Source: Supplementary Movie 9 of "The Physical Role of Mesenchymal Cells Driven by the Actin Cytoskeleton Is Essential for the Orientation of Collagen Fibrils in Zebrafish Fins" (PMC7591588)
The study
The authors ask how cells and collagen fibres interact physically, using actinotrichia, the thick, straight, unbranched collagen fibrils of the fish fin tip. They image fins, and also isolate mesenchymal cells and actinotrichia from the median fin folds of zebrafish larvae and culture them together.

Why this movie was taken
It is one of two live recordings of untreated co-cultures on Matrigel-coated glass. The authors looked for cells close to several fibrils lying in different directions; this field has two cells and three fibrils. Mesenchymal cells express Lifeact-mCherry (magenta, labels F-actin and shows the cell and its protrusions); actinotrichia carry And1full-GFP (green). Confocal stacks (z depth 16-20 µm range; stated as 19 µm) were taken every 6 min, 96 times, about 9.5 h. It is a single panel, a tilted 3D view with a reference grid and no printed clock. Scale bar 10 µm.

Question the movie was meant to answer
How do the cells and the fibrils behave over time when they are close together, in shape, position and direction?

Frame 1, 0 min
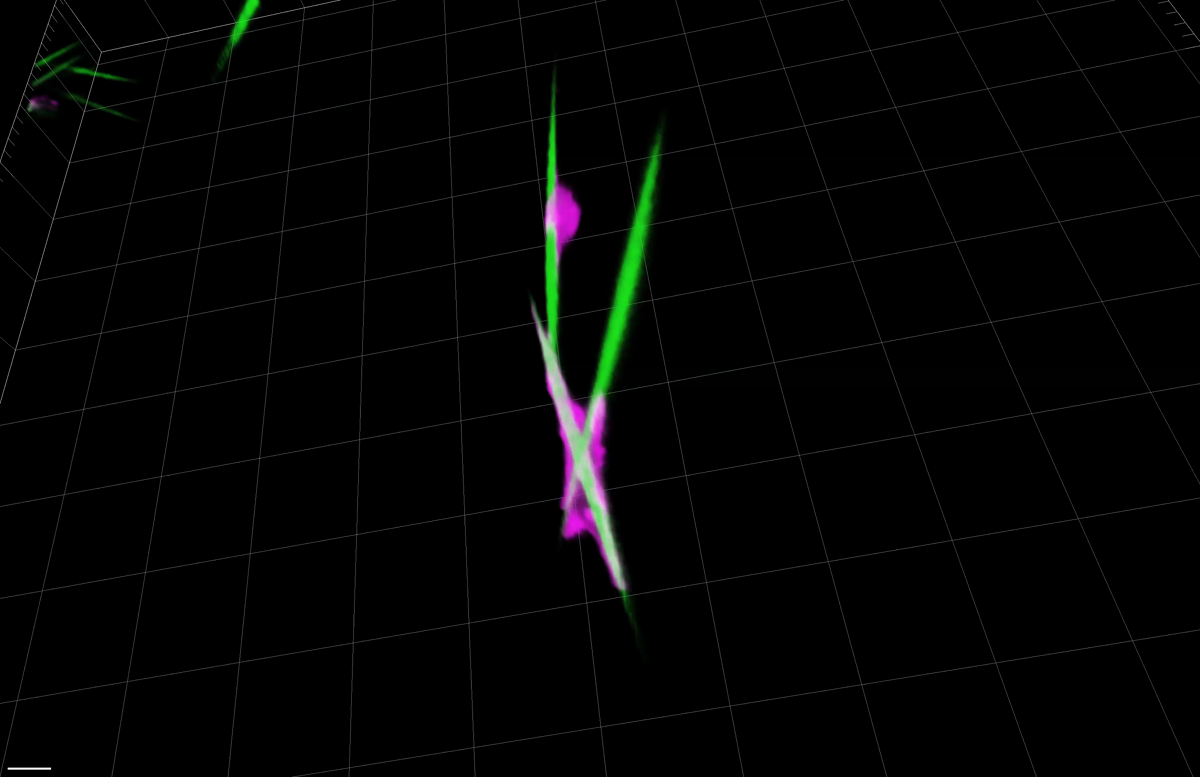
Fin-fold mesenchymal cells are meeting the collagen rods they normally live among. In the larval fin, actinotrichia lie in ordered, near-parallel arrays beneath the epidermis, and mesenchymal cells migrate between and along them. These rods are hyperfibrils built from collagens and Actinodin proteins such as And1, and are much stiffer than ordinary collagen networks. Here both are removed from the fin, so tissue tension and epidermal guidance are gone. What remains is the cell's own machinery: actin-driven protrusion, adhesion, probably through integrin-type receptors, and actomyosin pulling. The recording can show whether fibrils direct cell shape and movement, and whether cells in turn move fibrils that are free to shift.

Both cells already appear engaged. One sits as a compact, domed body on the side of a single fibril, with thin F-actin-rich tapers running along it, so its polarity follows one axis. The other is stretched over the crossing of two fibrils, and Lifeact follows their separate directions, giving the cell a branched shape; it ensheathes or closely lines much of the shorter rod. The first cell's fibril ends near this junction, so the two cells may be mechanically linked through collagen. Overlap in a tilted projection cannot prove adhesion, and one frame cannot show force. The fibrils look straight and splayed, not aligned.

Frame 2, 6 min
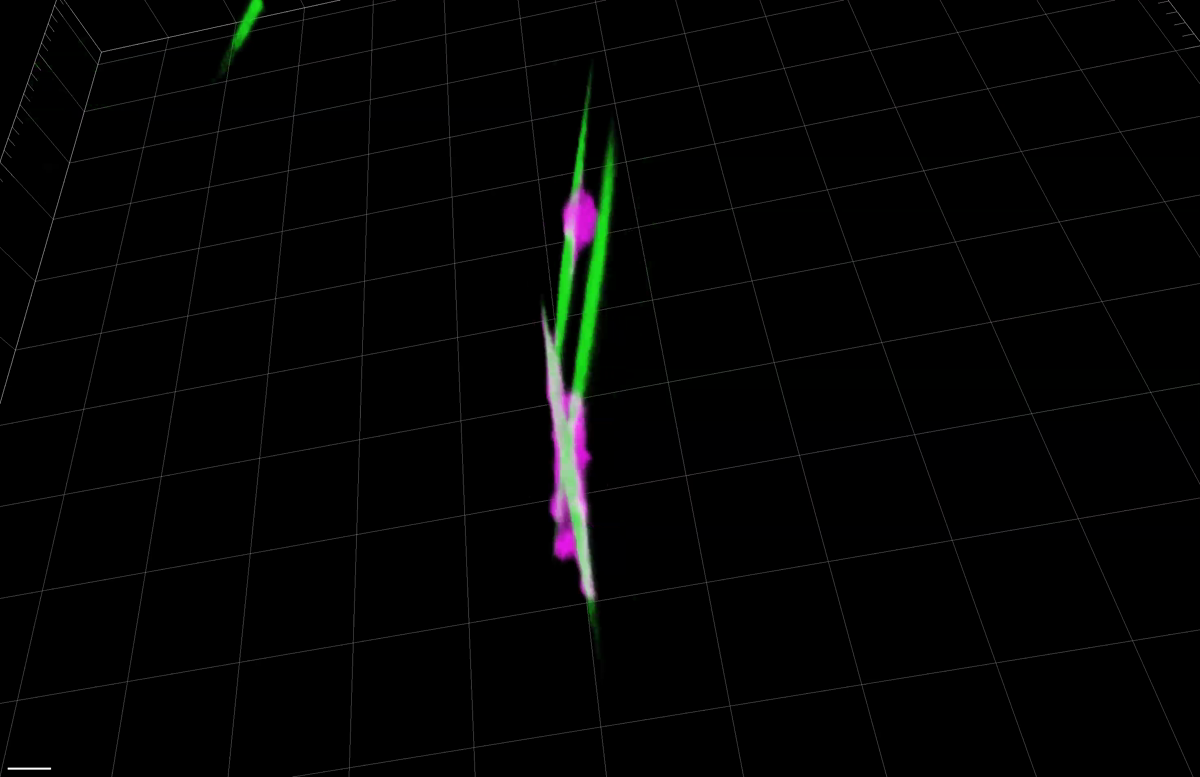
The lower cell now appears to be drawing its fibrils toward a common direction, working at their crossing like a hand closing scissors. In one 6 min step the angle of its X falls by nearly half, from roughly 33 to 18 degrees, as the second long rod and the short rod swing in opposite senses. The upper cell's rod also pivots toward the second long rod, so the gap between their free ends shrinks from nearly 30 to under 10 µm. The rods stay almost straight, so they pivot as stiff levers: a small pull near the crossing can sweep a tip far. The cell narrows with them, its lower lobes becoming rounder while its reach along the rods barely changes, which fits actomyosin shortening across its width, though myosin and force are not shown.

The upper cell stays at about the same place along its rod and is probably carried, not migrating. It now overlaps the rod differently, so the whole assembly may also have rolled, which would exaggerate the closure in this tilted view. A distant fibril hardly moves, arguing against a simple stage shift.

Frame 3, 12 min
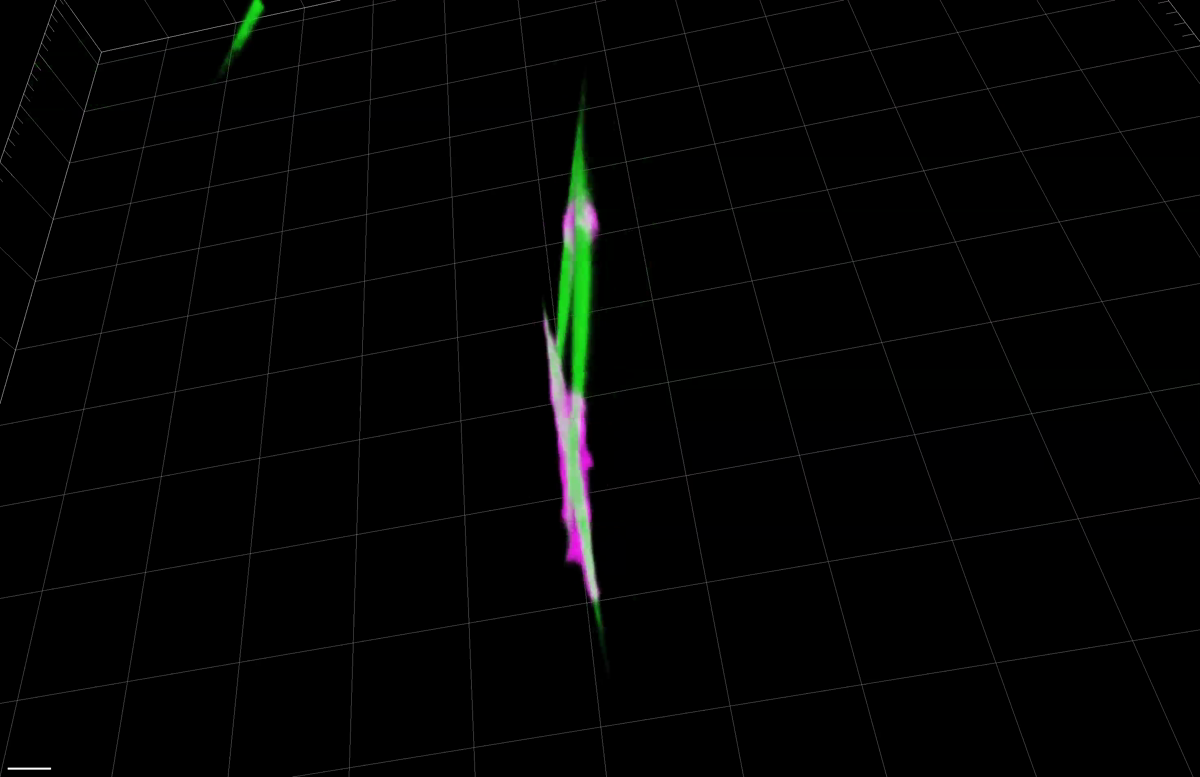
The lower cell keeps closing its fibrils, and the collagen has now brought the second long rod to the upper cell. Most of the motion belongs to this rod: it pivots about its end in the lower cell, its free tip sweeping roughly 7-10 µm in projection onto the neighbouring rod, while the short rod hardly turns. The lower cell's separate rounded lobes are drawn into a slimmer outline along the bundle, consistent with continued contraction across its width, though rearrangement of its adhesions could look similar.

The upper cell has barely moved along its own rod, yet now overlaps both, its F-actin visible on either side of the newcomer. It may be starting to bridge them, which would give the pair a second tie far from the hinge. However, the rod could simply be passing in front of it. If the cell is attached, the rods should stay together there; separation would argue for mere overlap.

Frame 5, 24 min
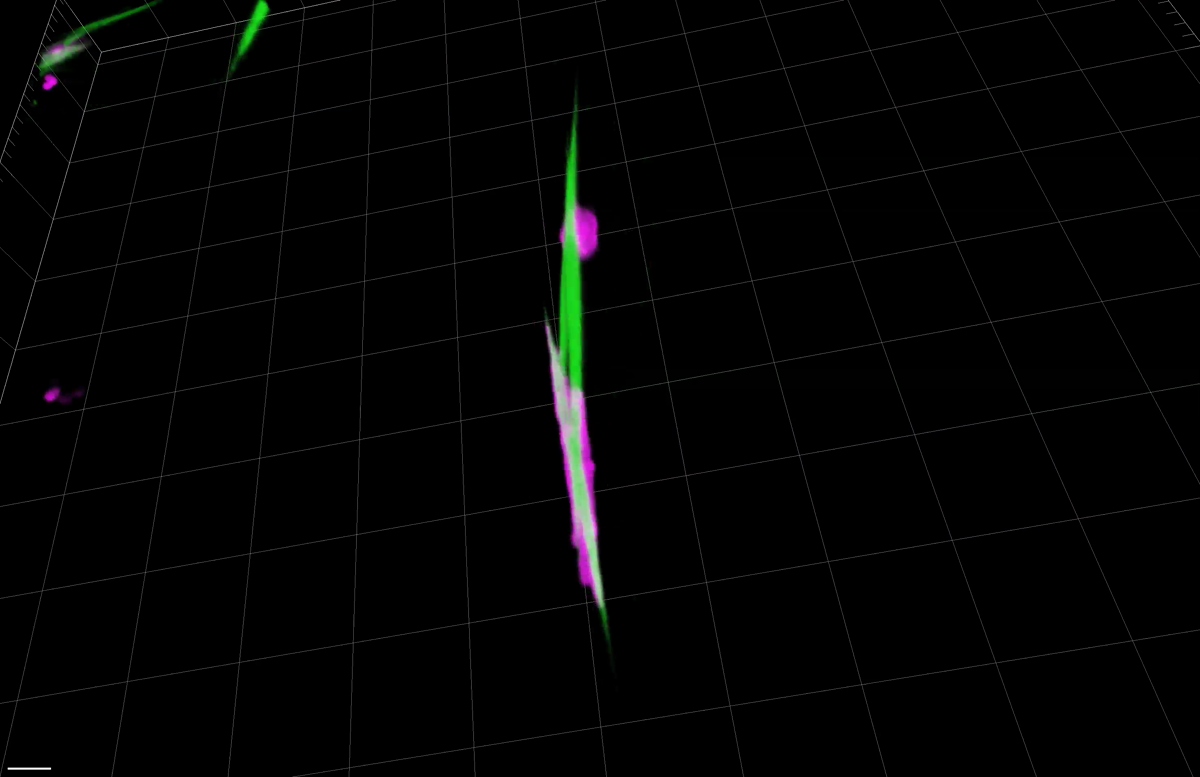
The two cells now hold the long fibrils as almost one bundle. The remaining gap has closed from the lower cell's hinge up past the upper cell, but the last few micrometres took 12 min, so closure is much slower than at first. That is expected if little separation is left to pull in, or if the rods now press against each other. The rods stay together beside the upper cell, which supports the proposed second tie without proving it.

The upper cell's outer edge hardly moves sideways while the rods shift inward across it, exposing a rounded body with only a narrow rim on the far side. The cell has probably been displaced around the bundle or is rounding up on it, and it also moves about 4 µm toward its neighbour; rolling of the assembly could contribute.

The lower cell smooths its flank, and its low lobe creeps about 5 µm along the rods. Its two ends move less than 2 µm, so the cell is probably spreading its bulk along the bundle it has helped to form without lengthening yet. The short rod still diverges slightly.

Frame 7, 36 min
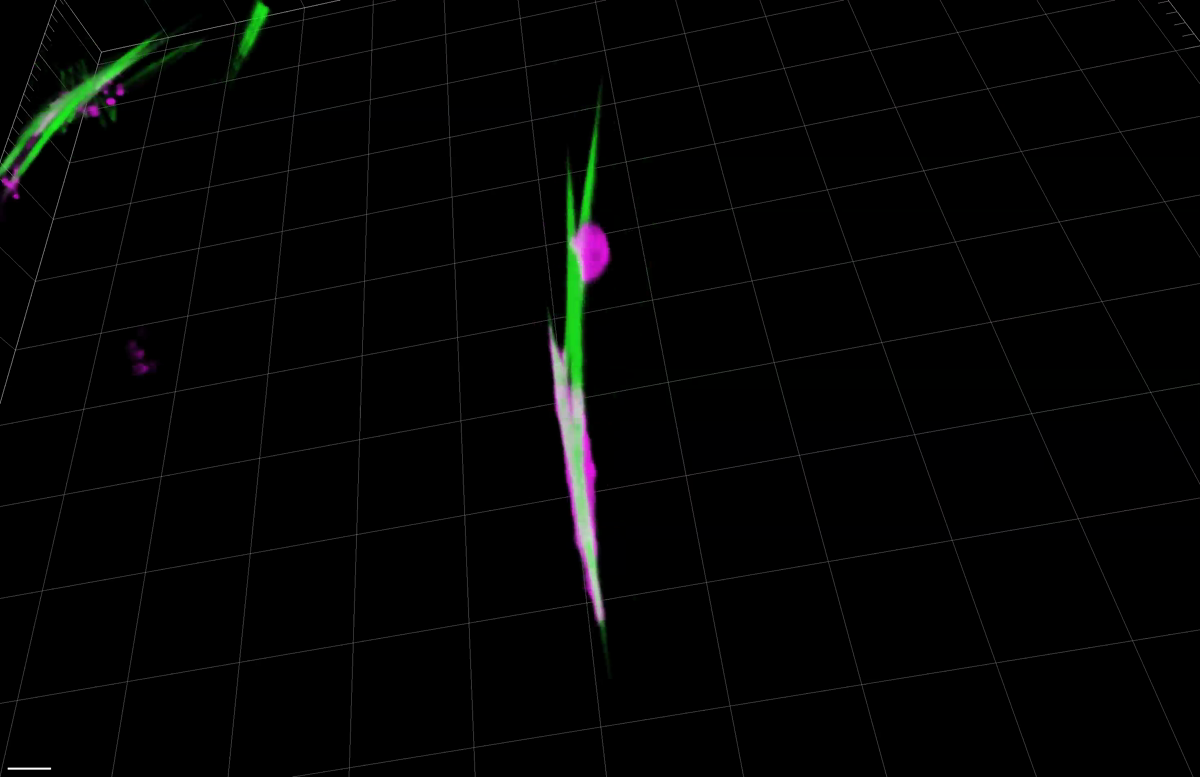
The long fibrils have swung past alignment, so the upper cell now sits where they meet rather than on a single closed bundle. Between the two cells the fibrils stay pressed together, but beyond the upper cell their tips spread apart by roughly 8 µm in projection, most of it in the first 6 min. The compact 24 min bundle was therefore partly a passing alignment, not a settled state. Contact persisting beside the cell, with divergence just beyond it, fits that cell acting as a second clamp or pivot, though rolling of the assembly could also open the tips.

The upper cell rounds into a smooth dome with a narrow, collagen-overlapping base, and shifts about 7 µm toward its neighbour, mainly in the second half. The longer tip moves only 1-3 µm lengthwise, so the cell is probably sliding along the fibrils. The lower cell flattens its remaining lobe. Its far end gains about 3 µm down the bundle while its near end draws back about as much along the short rod, so it is shifting as a whole along the collagen, or being carried with it, without lengthening.

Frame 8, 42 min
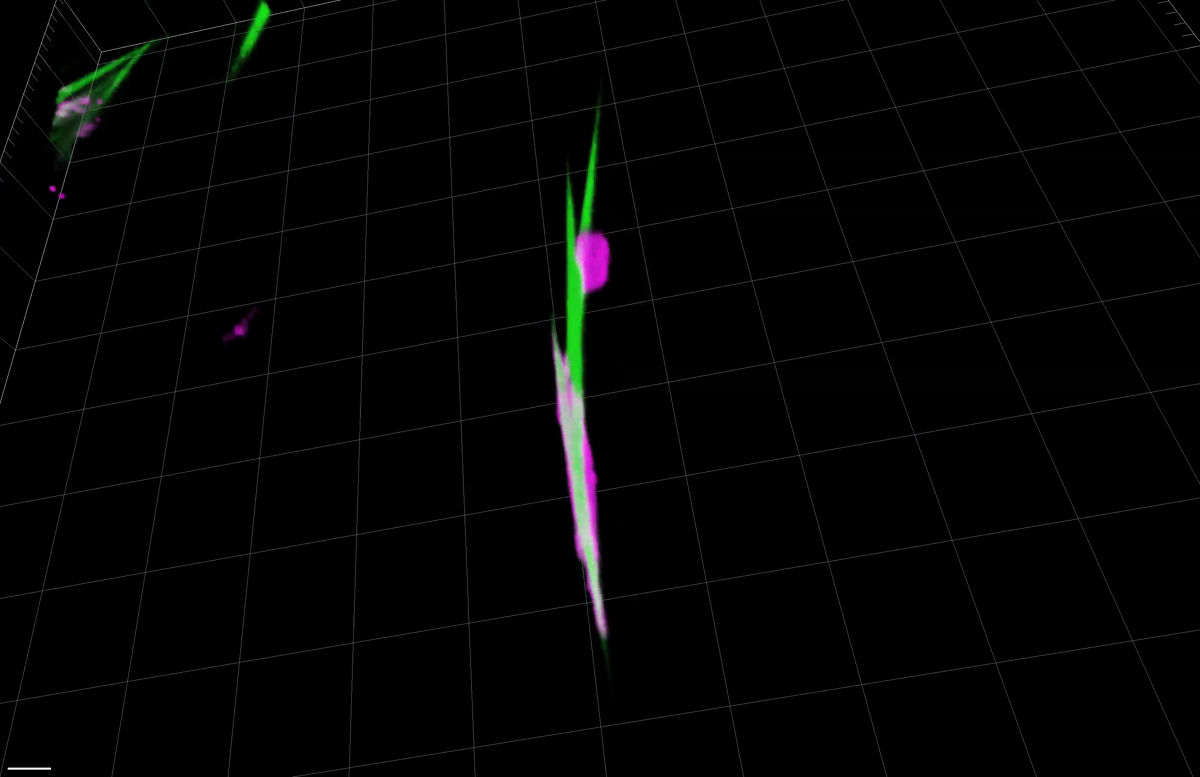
The upper cell is creeping along the collagen toward its neighbour. Its whole body shifts about 3 µm in 6 min, both ends together, while the longer rod shifts less, so at least part of this is movement along the fibrils rather than transport with them. Its outer flank flattens and its collagen-overlapping edge draws back slightly from the shorter-tipped rod. Adhesions there are probably being released and remade as its cortex reshapes. The rods' divergence beyond the cell hardly changes, so it is not visibly prying them apart or closing them now.

The lower cell moves about 3 µm farther down the bundle at both ends, as the short rod slides a couple of micrometres the same way and its free tip edges inward. This slightly reverses the rod's earlier divergence. Cell and rod are probably travelling partly together, as expected if the cell grips the rod, though traction is unseen.

At the field edge, a separate cell-fibril cluster changes position and outline abruptly. It is probably loosely attached and drifting, so its apparent bending is weak evidence of cell force.

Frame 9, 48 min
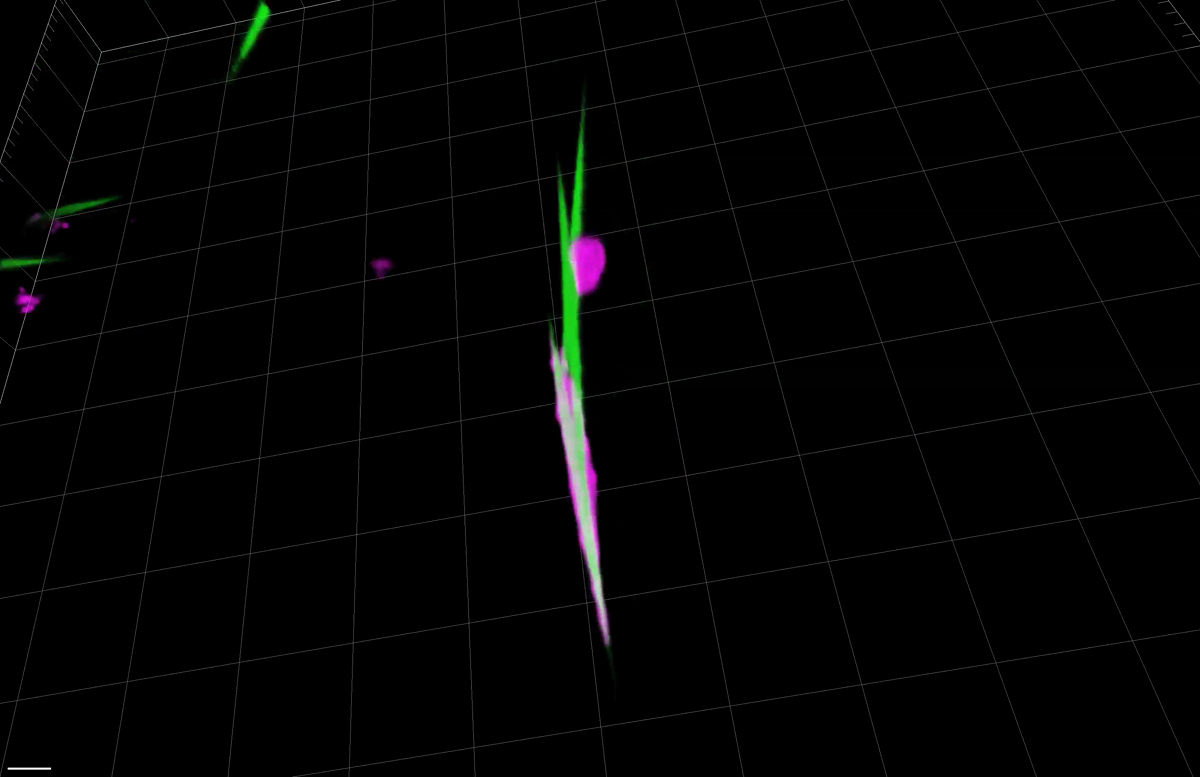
The two cells and their fibrils now turn largely as one body, so the cells behave like clamps on a shared bundle. Both upper tips sweep the same way, by roughly 4 µm for the longer rod and 2 µm for the shorter, while the lower cell's far end shifts slightly the opposite way. That puts the pivot within the lower cell. Because the longer tip moves farther, the rods' divergence also narrows a little, but rolling could contribute.

The upper cell is carried with the bundle and creeps only about 1 µm farther toward its neighbour, slower than before. Its free end rounds while the end facing the lower cell tapers against the collagen, possibly an early polarity. The lower cell bulges slightly beside the short rod's upper end, suggesting local F-actin remodelling.

The field-edge cluster is replaced by separated fibrils and fragments, and a small Lifeact-positive fragment appears to jump about 35 µm, too fast for crawling. Such drift makes passive motion a possible contributor to the bundle's small rotation.

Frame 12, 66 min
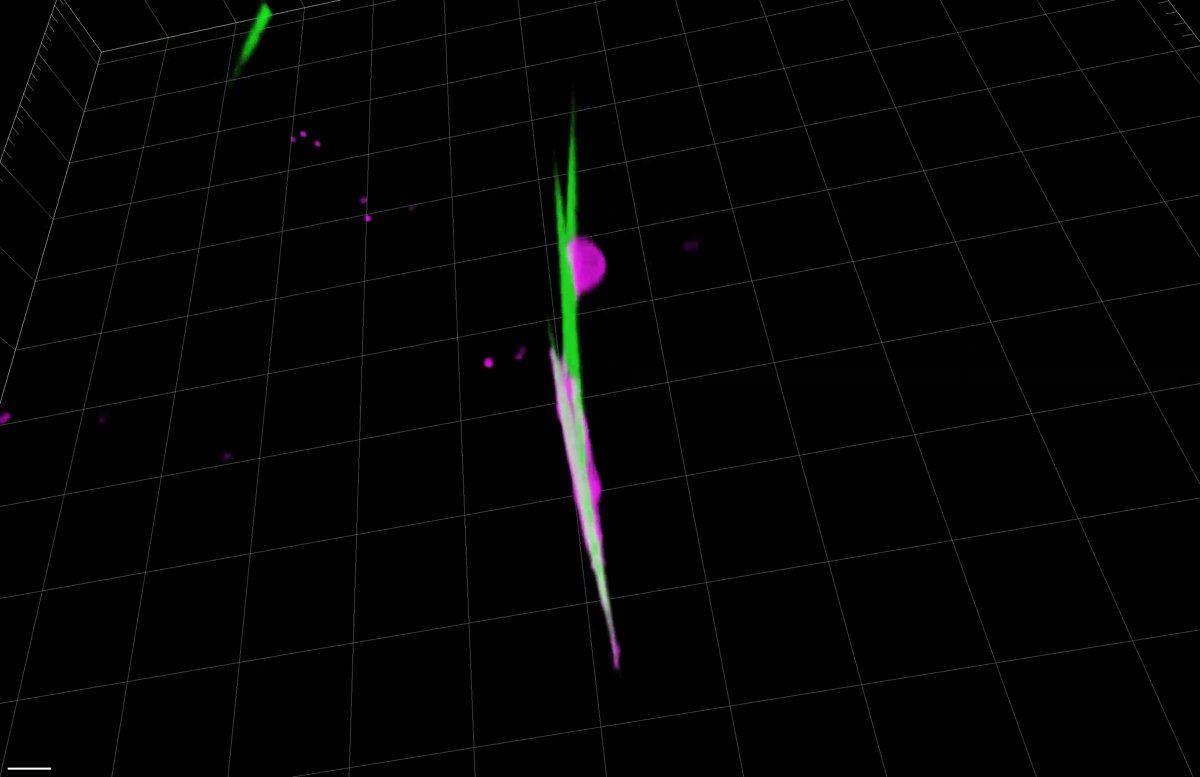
The lower cell is now growing along the bundle while the collagen settles. Its far end advances about 6 µm, mostly by 60 min, over a stretch where bare fibril was faintly visible before. It ends in a narrow Lifeact-rich tip with little And1 overlap, so protrusive actin probably leads along the fibril and may reach just past its end. A bulge on the cell's flank shifts a few micrometres the same way, while the swelling by the short rod's upper end smooths out, fitting redistribution of cortex and cytoplasm along the collagen axis.

The long rods' free tips swing another 1-2 µm, the longer one more, narrowing their gap slightly; by 60 min this largely stops. Debris shifts tens of micrometres between frames around a nearly still assembly, so adhesion to the substrate probably steadies it.

The upper cell has stopped creeping. It spreads its base against the collagen as a nearly symmetrical half-dome, so the taper I read as early polarity did not last.

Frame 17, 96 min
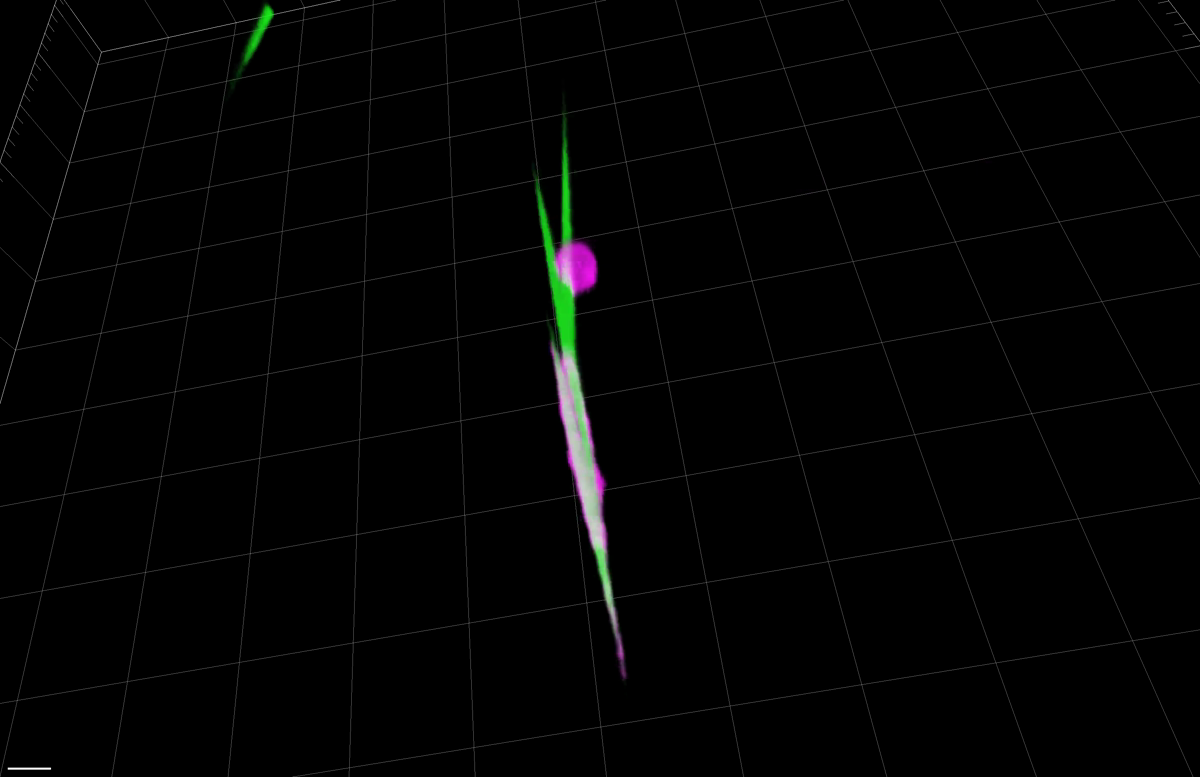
The upper cell is now settling into the fork between the two long fibrils as that fork reopens, so the settling I described at 66 min was only a pause. Gap between the tips is steady until 84 min, then widens in projection from about 4 to 6.5 µm by 96 min, mainly because the shorter-tipped rod swings outward. The point where the rods part shifts from the cell's upper edge to near its lower edge. Meanwhile the cell moves 2-3 µm across the longer rod, not along it, and rounds up between the two. It may be wedging them apart, although rods pulled or levered from the lower cell could equally open space for it. Either way, it is not holding a tight clamp.

The lower cell gains about 2 µm at its far tip by 78 min, then stops. Its body broadens over the rods and ends in a clearer shoulder above the thin process, while a flank bulge briefly swells at 72 min. Rolling of the bundle could contribute to both cells' changes.

